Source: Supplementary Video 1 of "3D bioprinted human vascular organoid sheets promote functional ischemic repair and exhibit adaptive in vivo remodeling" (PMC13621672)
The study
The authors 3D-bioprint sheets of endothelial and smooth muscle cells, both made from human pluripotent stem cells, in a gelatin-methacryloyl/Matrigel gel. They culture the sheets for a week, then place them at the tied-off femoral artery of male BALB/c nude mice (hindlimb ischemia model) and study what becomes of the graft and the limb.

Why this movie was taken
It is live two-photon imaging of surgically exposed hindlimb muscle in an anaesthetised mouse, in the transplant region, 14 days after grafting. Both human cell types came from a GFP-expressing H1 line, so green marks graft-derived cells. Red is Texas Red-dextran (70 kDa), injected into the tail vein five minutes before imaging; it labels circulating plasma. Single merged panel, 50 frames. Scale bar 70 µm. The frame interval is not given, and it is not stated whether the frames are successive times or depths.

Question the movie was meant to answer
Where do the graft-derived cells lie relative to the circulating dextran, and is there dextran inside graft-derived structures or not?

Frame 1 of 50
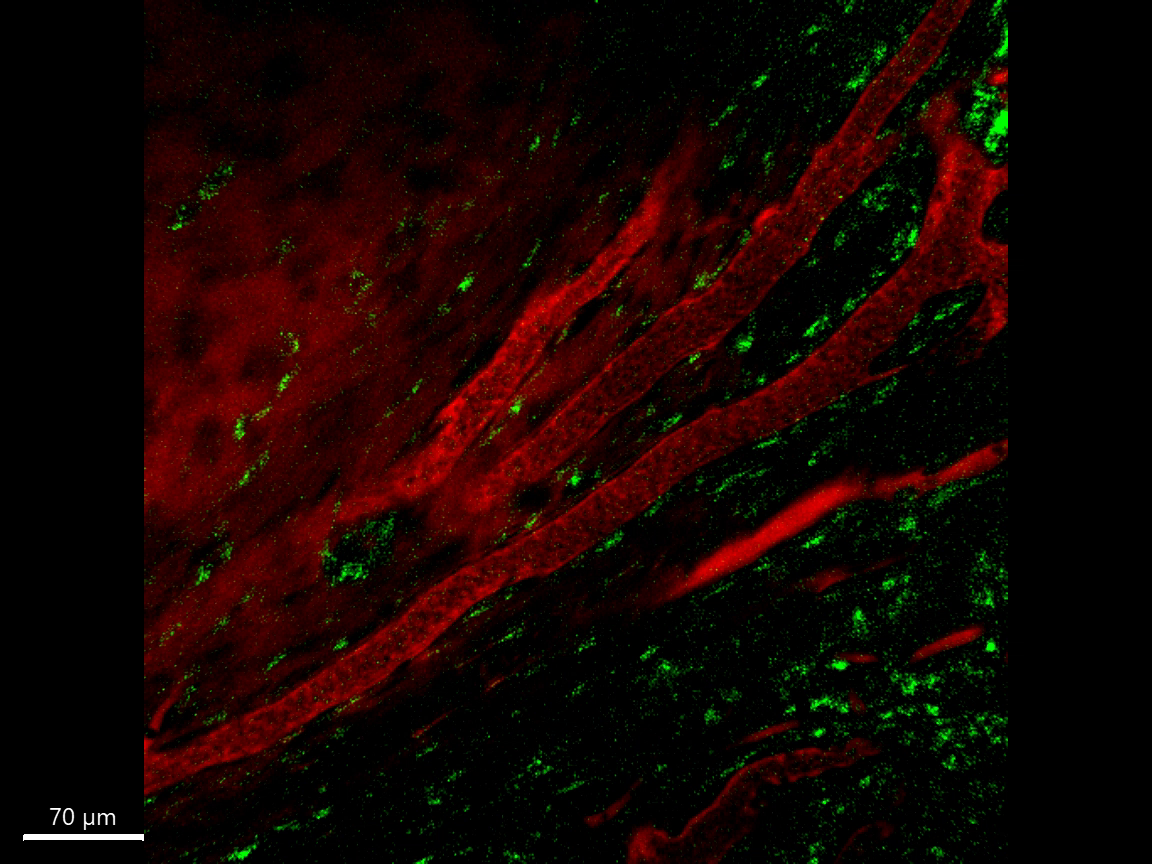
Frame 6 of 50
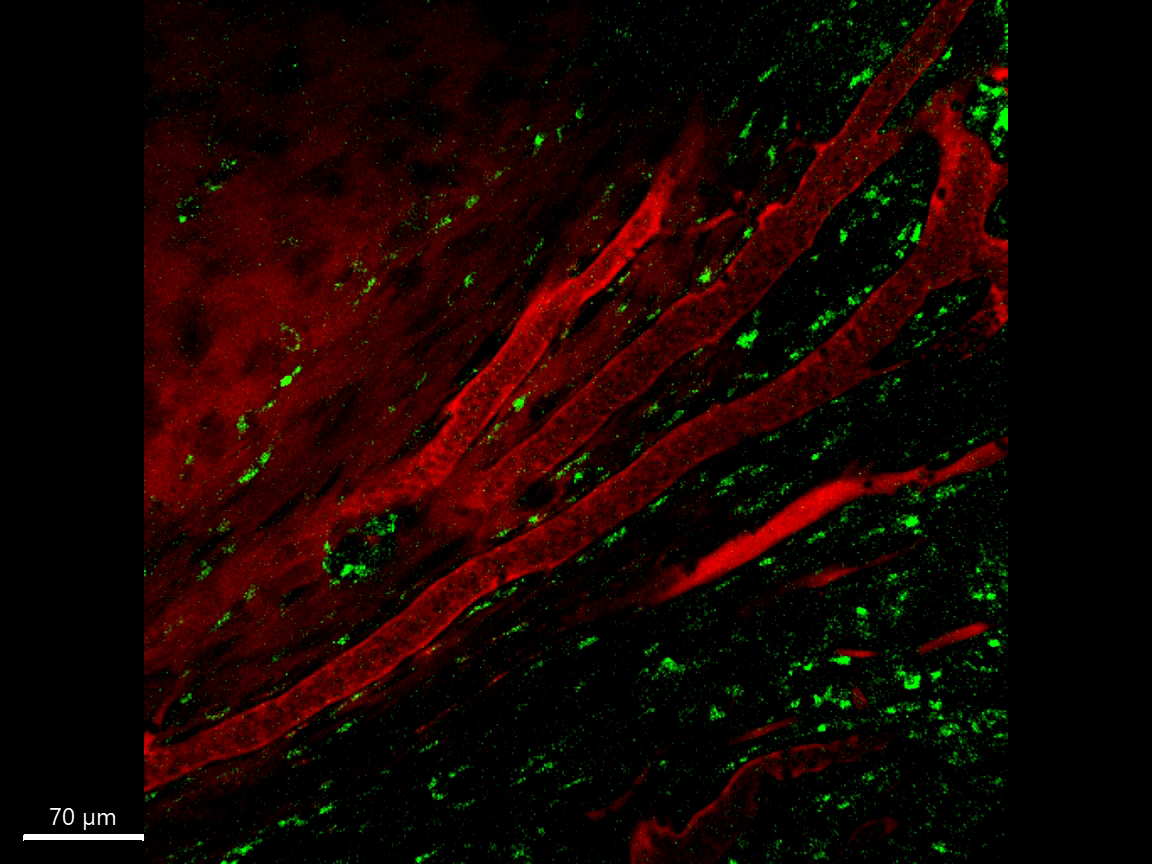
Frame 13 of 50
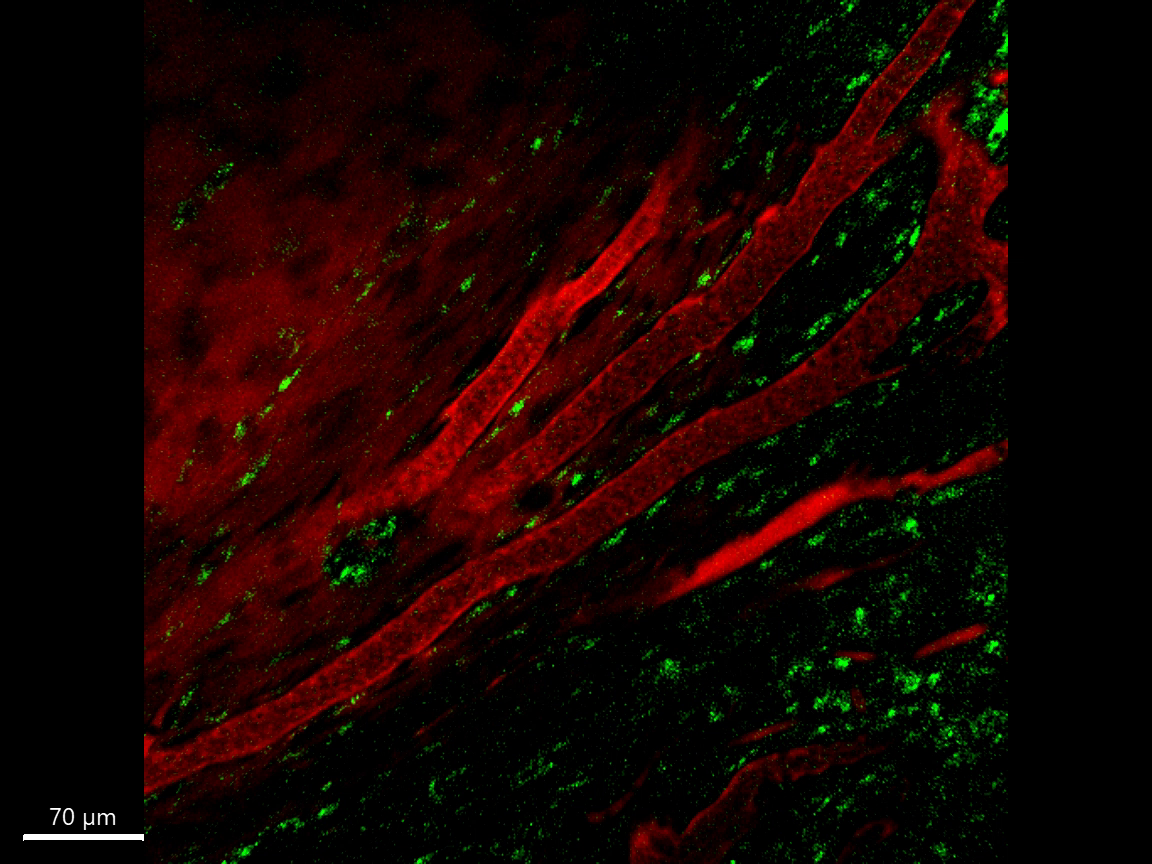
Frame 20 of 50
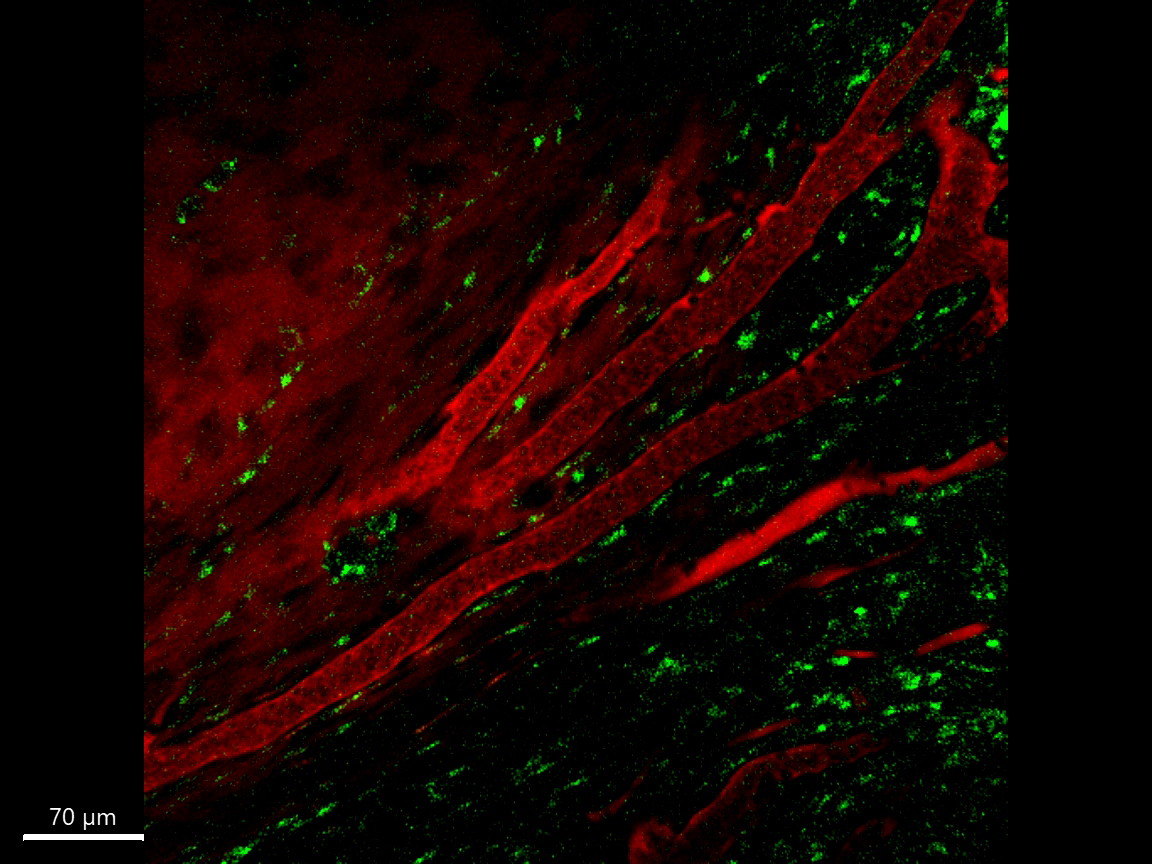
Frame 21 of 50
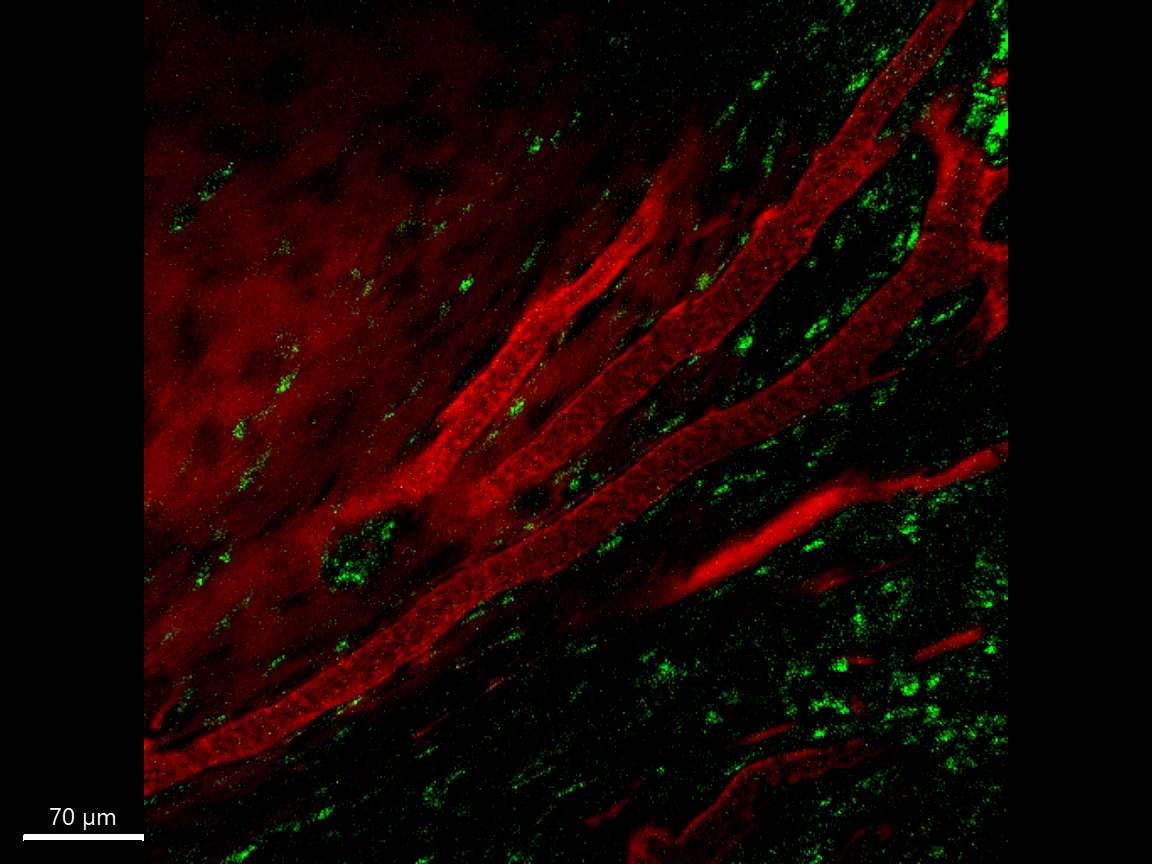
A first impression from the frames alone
Leukocyte-sized bodies creep steadily the same way along separate vessels while grafted cells stay still. Dextran-free discs about 6–7 µm across advance at about 0.6 to 1.4 µm per frame, one over some 50 µm, while GFP cells beside them do not move. Endothelial nuclei would not travel and free red cells should move faster. Nude mice lack most T cells, so neutrophils, monocytes or NK cells are the likelier candidates (inference). A response to ischaemia, to surgical exposure or to human cells would each matter differently for graft survival.

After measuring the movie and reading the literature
Cell-sized dark bodies move slowly through two vessels
In one movie of mouse muscle carrying grafted human cells, small round bodies that exclude the blood dye drift slowly and all one way along two vessels while the graft cells stay put, which is most likely ordinary rolling of white blood cells, though no marker proves it.

Three tests that would settle this cannot be run: there is no leukocyte marker, no frame interval and no control movie. What follows concerns one field in one mouse.

Blood plasma is red in this movie, so cells in it appear as holes. In two vessels, a handful of round, nearly black holes move steadily one way. After removing tissue shake, a blind spot detector found them as ordered trails. All 10 of 10 lumen tracks with at least 7 µm of net travel go the same way, 7 in the branching vessel and 3 in its neighbour; some may be pieces of one body. Seven exceed 12 µm, only one of them in the neighbour. Scrambling frame order 50 times never gave more than 3. The clearest lines cover 39-73 µm. The bodies are 5-6 µm wide and hold no GFP above background, while GFP cells beside them moved 0.3 px or less. Drift cannot explain this.

The most likely reading is leukocyte rolling. The bodies are darker and last longer than the surrounding speckle, differ in speed, and one almost stops before going on. In stretches without discs, the blood speckle shows no slow drift, although an artificial drift added there was detected. But in three of five stretches with discs, weak slow drift remains after the discs are masked. That could be faint discs or a slow layer of red cells, so red cells remain a real rival and I lowered the probability to 70%. Wall contact is also unproved: several bodies lie well inside the vessel outline. Short tracks are unsafe, because fixed holes beside the vessel produced two false ones of 5 µm.

The cause is untested. Surgical exposure alone induces profound rolling in mouse cremaster, and rolling is known in exposed, injured hindlimb muscle, the nearest known result. The day-28 movie is too unstable to show blood cells.

The paper uses the movie only to argue that graft structures carry dextran. Its Fig. 7 could not be opened. The supplements contain no two-photon figure; Fig. S8 has no leukocyte stain, and Fig. S11 shows stress and NF-kB scores raised in graft endothelium at day 7, with cytokine scores low, which does not test these vessels. Verdict: the movement is real and unreported; its most likely cause is ordinary, and only the setting is new.

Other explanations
(1) Red cells or clumps in a slow layer of blood, about 17%: for, size close to a mouse red cell (established knowledge) and the leftover drift in disc-bearing stretches; against, discs are much darker and longer-lived than the speckle, move at unequal speeds, and speckle downstream does not creep. (2) Leukocytes actively crawling, about 10%: possible if frames are many seconds apart; against, one shared direction in both vessels. (3) Focus or sample drift, or a depth stack, about 2%: against, GFP clusters and fixed spots hold still, speeds are unequal, and shuffling destroys the tracks. Odd/even focus shifts do make discs blink. (4) GFP graft-derived myeloid cells, platelet clumps or others, about 1%: no green in discs. Cause is a separate, untested question: surgical exposure, ischaemia and graft cannot be told apart; exposure alone induces profound rolling in cremaster.

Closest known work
Nearest: PMC4010495 (opened): mouse quadriceps venules by intravital microscopy, rolling defined as slower than red cells; rolling rises after damaging exercise. Same: exposed hindlimb muscle, rolling. Differs: labelled cells, no ligation, no graft. PMC4396399 (opened): surgical exteriorisation of cremaster alone induces profound P-selectin rolling. Same: a sufficient cause. Differs: muscle and method. PMC9128835 (opened): two-photon, BALB/c, antibody-labelled flowing, rolling, crawling and adherent leukocytes near venous stroke; differs: brain, labelled. PMC6045577 (opened): rolling seen without cell label by bright field in new corneal venules. PMC3414823 (opened): human leukocytes rolling in human skin vessels grafted to SCID mice. PMC5098908 (opened): neutrophil slow rolling 0.84-1.55 µm/s in flow chambers. Left as new: only the setting, slow dye-excluding bodies beside a bioprinted vascular graft in a ligated limb; my searches found no such report.

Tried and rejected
Red-cell speed by speckle correlation: no reliable fast peak to 200 px lag, so no ratio of disc to blood speed. In a check masked rows, slow drift remained in some (branch w22-28: 0.062 at 3 px; neighbour w10-16: 0.096 at 3 px and 0.129 at 5 px for lag 2); my first report understated this. Frame interval from jitter: motion repeats near 0.47 cycles/frame but is nearly uniform within each frame, so the interval cannot be fixed. Relaxed re-tracking mislinked (two tracks share a start); speeds come from checks. A check's weaker ridges are at noise level. One 3.9 µm lumen track is excluded as too short. Day-28 detector: hits near frame or registration edges and torn lines only.

